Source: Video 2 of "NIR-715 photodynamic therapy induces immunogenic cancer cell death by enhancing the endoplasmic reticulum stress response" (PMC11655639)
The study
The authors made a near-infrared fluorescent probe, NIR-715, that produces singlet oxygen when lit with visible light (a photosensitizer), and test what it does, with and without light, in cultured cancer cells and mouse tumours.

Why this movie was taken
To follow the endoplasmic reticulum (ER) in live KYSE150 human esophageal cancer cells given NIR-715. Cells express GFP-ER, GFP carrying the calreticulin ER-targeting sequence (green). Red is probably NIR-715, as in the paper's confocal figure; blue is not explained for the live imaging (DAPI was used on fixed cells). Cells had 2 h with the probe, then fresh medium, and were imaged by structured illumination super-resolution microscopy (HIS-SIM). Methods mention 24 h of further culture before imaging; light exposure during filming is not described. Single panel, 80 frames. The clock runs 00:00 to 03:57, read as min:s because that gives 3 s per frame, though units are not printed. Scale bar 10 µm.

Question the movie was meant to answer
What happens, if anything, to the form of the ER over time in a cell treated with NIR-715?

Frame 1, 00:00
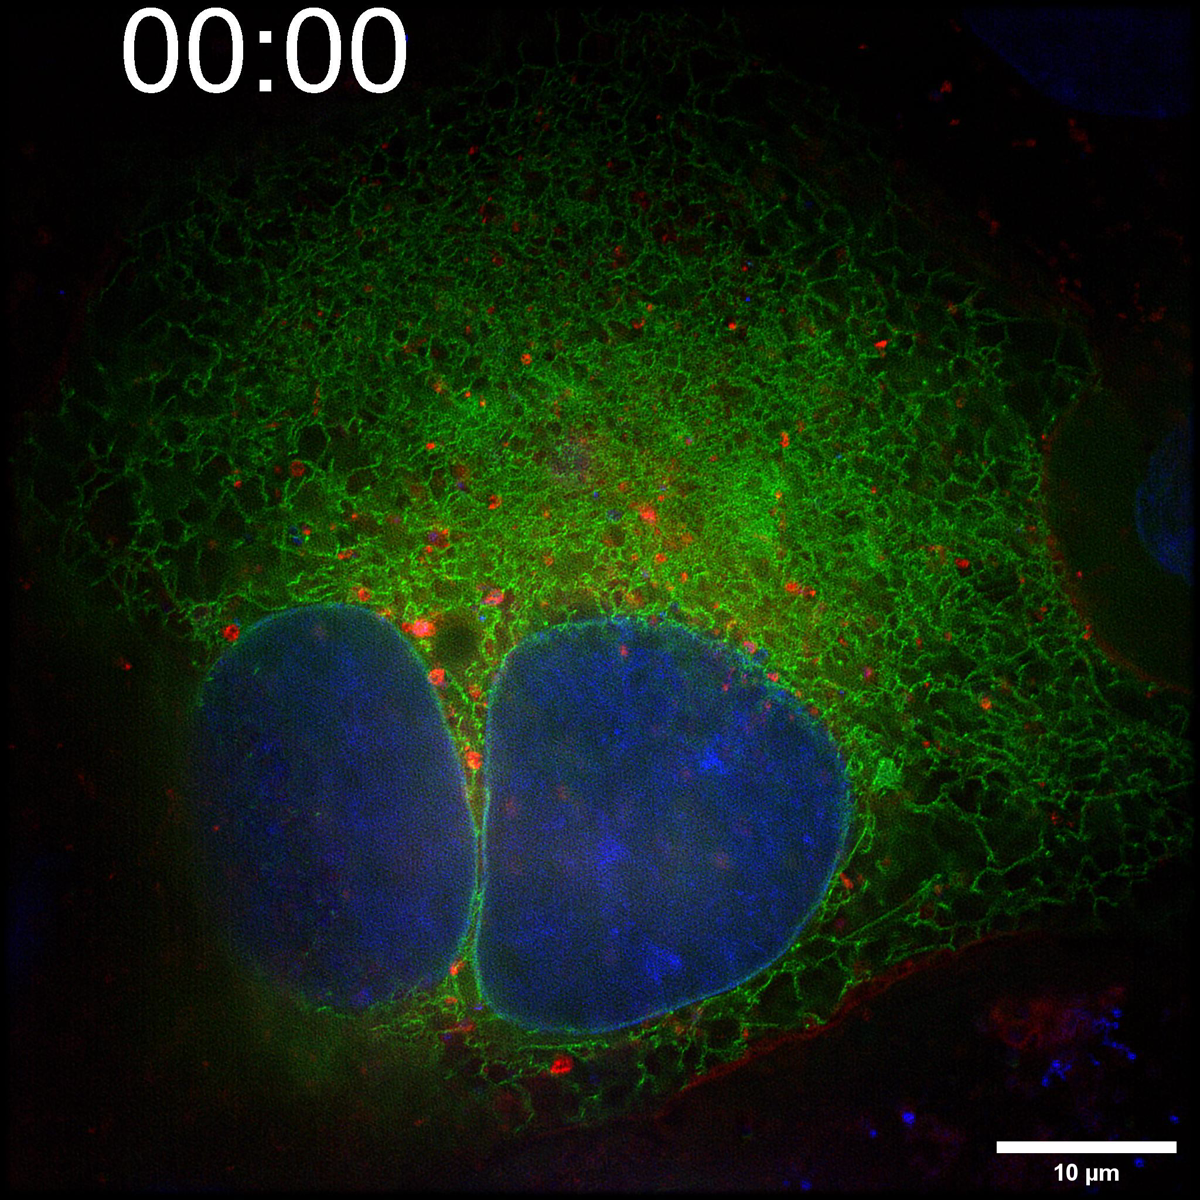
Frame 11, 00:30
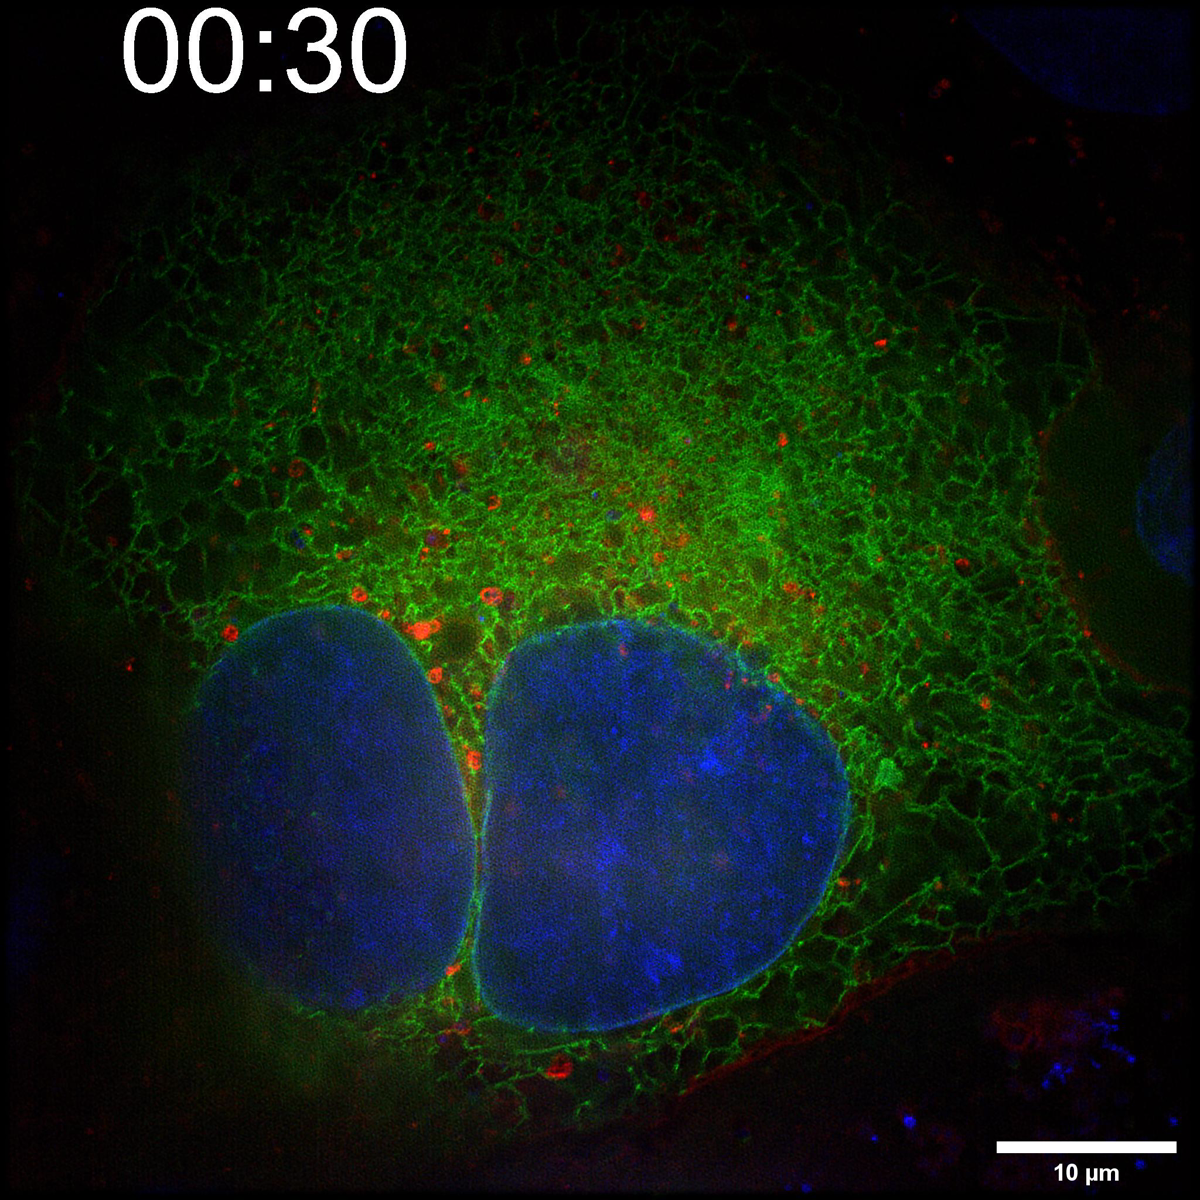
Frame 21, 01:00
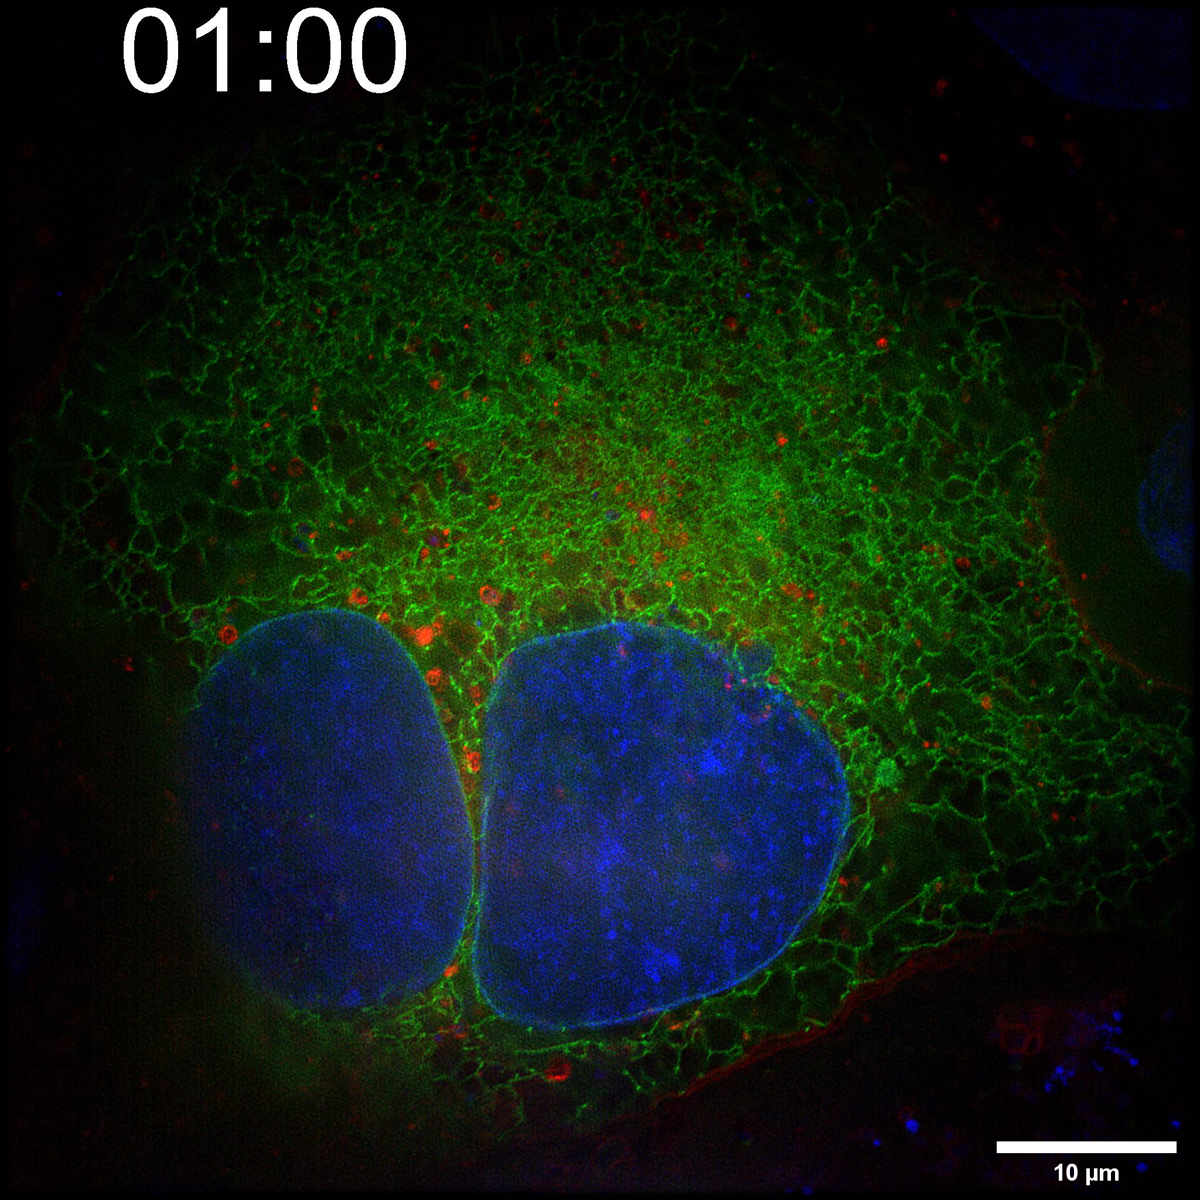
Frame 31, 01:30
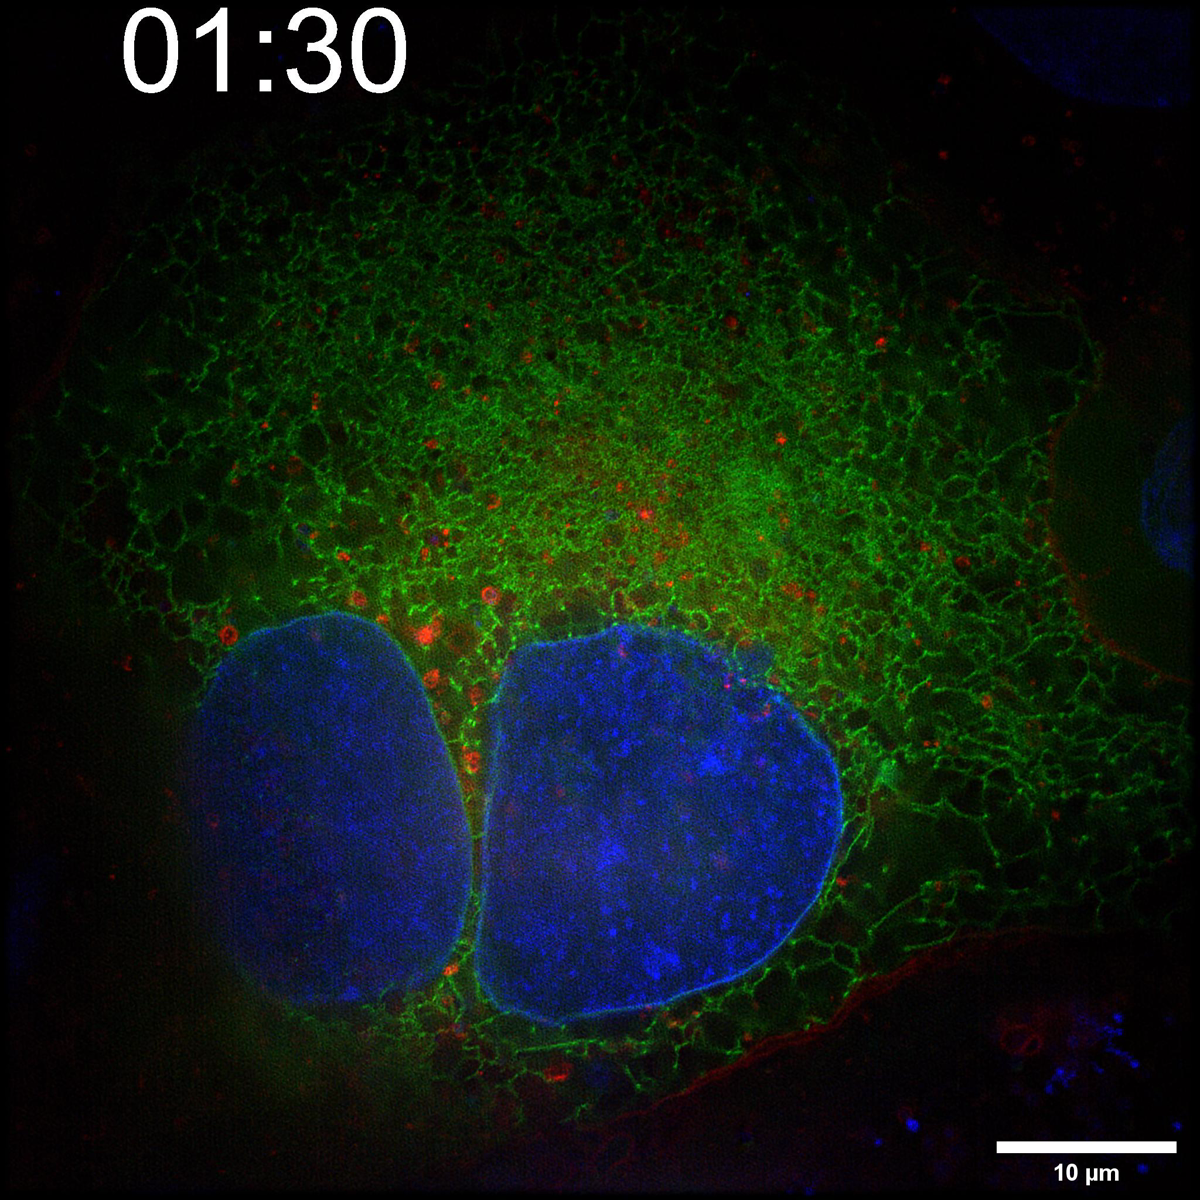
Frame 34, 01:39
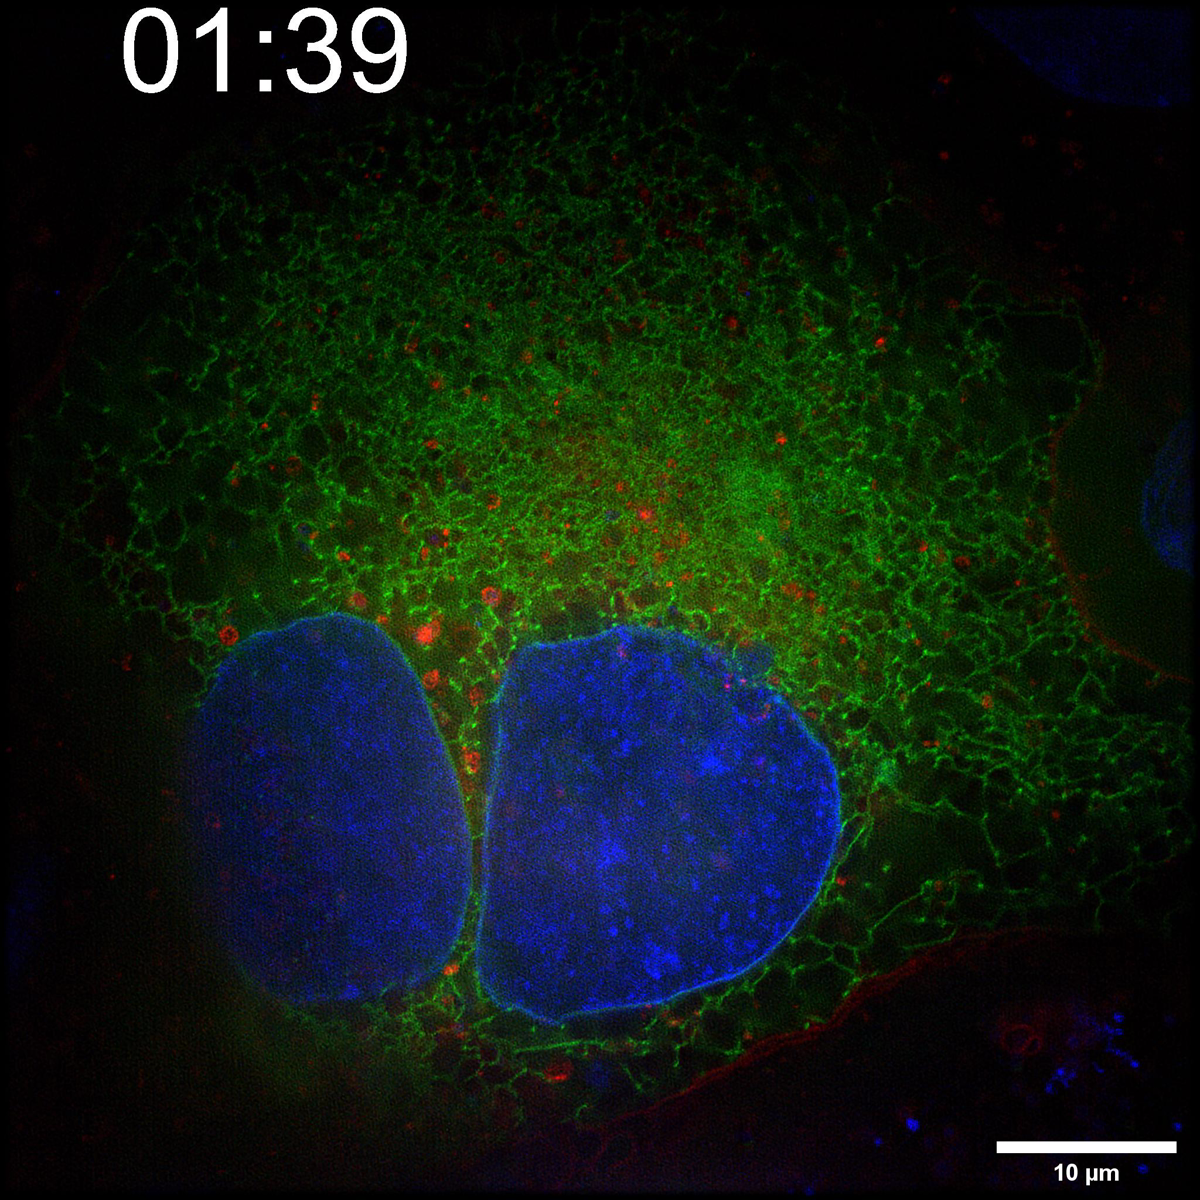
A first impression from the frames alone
Probe-loaded bodies round up, then fade as the ER beads and swells: possible organelle leakage. Seen: the largest upper body begins compact, bright and irregular. By about 01:06-01:30 it looks rounder, larger and granular, before the ER clearly beads. It then blurs and loses signal by about 02:21-02:42, while bodies lower in the cleft keep theirs. Known: endolysosomal photosensitizers can rupture their organelle when lit and spread through the cytoplasm. Inference: released probe, protons or calcium might hasten the ER change, giving a two-step route in which the first target is not the ER. Height change and bleaching remain possible.

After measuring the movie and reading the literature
Fading probe bodies: more likely defocus than leakage
In one cell, a bright probe-filled body beside the nucleus blurs and fades, but it does not swell first and it fades after the ER begins to bead, so leakage as a first step is not supported and local loss of focus, though untested, is the likelier cause.

What cannot be tested comes first. There is no z-stack, organelle marker, rupture reporter or unlit control, so the cause of fading is inferred, and a check I hoped would generalise my reading failed in Video 3.

What is seen: the largest probe-loaded body at the mouth of the cleft between two nuclei blurs and fades. Its red peak drops from 245 at frame 37 to 108 at frame 61, while a lower body in the cleft holds better. It becomes more compact, as an arm fades and a small ring separates. It does not enlarge: its area above a fixed level shrinks from 658 to 503 pixels over frames 1-31. Its core starts clipped and clears gradually, which reveals the granular look.

The order is against leakage as the trigger, for this one body. ER beading turns upward near frame 28 at the cleft mouth and 35 in the whole cell; the body breaks at frames 37-40. Other bodies are less tidy: several of four soften earlier, and 8 of 131 had lost half their contrast before frame 36.

Why does it fade? Central signal falls 66% but signal within 30 pixels only 36%, with a growing tail, so light spreads. Both defocus and slow leakage would do that. No pulse appears in the cleft cytoplasm. The neighbouring nuclear rim recedes about a micrometre, and 14 of 26 bodies near the nuclei fade against 23 of 105 elsewhere (p=0.003, cut-off chosen afterwards). In Video 3, bodies touching a nucleus haze over as its rim broadens from 6 to 37 pixels.

Several measurements resist. Across all red peaks in Video 3, near-nucleus fading is not commoner: 5 of 16 against 22 of 59. Most faders here, 23 of 37, are not near a nucleus. The rim beside body A recedes steadily and stays fairly sharp, and blurring the body's own image explains only 60-65% of late variance. I therefore hold local defocus at about 60% for body A only, with bleaching and leakage as live alternatives.

The paper prints this movie in Fig. 4D as light-induced ER disruption and, in the passages and figures I read, does not follow these bodies. Light-driven relocation of photosensitizers from lysosomes is already known; only the proposed order would be new.

Verdict: real fading, no early enlargement, interpretation not supported.

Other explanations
1. Photo-rupture or leakage, at any time: ~20% for A; as a trigger BEFORE the ER change ~7%. For: known in lysosomal photosensitizers; spreading halo; some other bodies soften before beading. Against: A's knee follows ER beading; no pulse in cleft cytoplasm, whose ratio to reference cytoplasm falls from 1.84 (f19) to 1.37; a ~1.5 um halo held for a minute does not suit freely diffusing dye (inference). Slow membrane-bound spread is not excluded. 
2. Bleaching, alone: ~15%. For: general decline, median retention of 320 spots 0.79 at f53 and 0.55 at f80. Against: A widens, and falls far faster than F and G; uneven bleaching between bodies remains possible, and could suit the 23 faders away from nuclei. 
3. Early swelling: ~5%. Red area shrinks. For: the blue patch in A grows (119 to ~290-320 px half-area, f1-f37), after dimming 70% by f19 and partly recovering by f43 (16.9k, 5.1k, 12.8k). Meaning unknown; not general in 67 bodies, though D also gains blue. 
4. Global focus drift: rejected; neighbours stay sharp.

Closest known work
Nearest, PMC7072415 (opened): light moves TPCS2a from endo/lysosomes to cytosol in HT-29 cells with less LysoTracker signal. Same: punctate photosensitizer loses its puncta when lit. Differs: identified lysosomes, before/after images, no ER sequence. 
PMC10189857 (opened): states that existing lysosome-targeting photosensitizers leak and redistribute during light-induced permeabilisation; its own dye is retained. 
PMC13557452 (opened): sunitinib, SIM, lysosome enlargement with ER fragmentation; drug dose, not seconds-scale light. 
PMC2668765 (abstract only): rapid reversible ER fission in neurons after glutamate. 
Left as new: only the proposed order, body leakage before ER beading, and body A's timing goes against it.

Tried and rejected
Near-nucleus fading as a general rule: fails in Video 3 at every cut-off tried (30, 60, 100, 150 px; p 0.34-0.77), and at 10 px in this movie. Cytoplasmic pulse of probe: none. Fading tied to brightness: rho -0.14, p=0.11. Blue recovery as a general event: absent in 67 bodies. Nuclear area after f49 unusable; before that the merged mask shrinks 206k to 187k px, partly by cleft opening. Rim fits failed for the right nucleus top and lower edge and for the first value near A. Body knees are noisy. The separate-lobe row in a check jumped to the big body and was discarded. Red rings appearing over the left nucleus from f25-33 may be growing rather than entering focus, so they are not used as evidence.

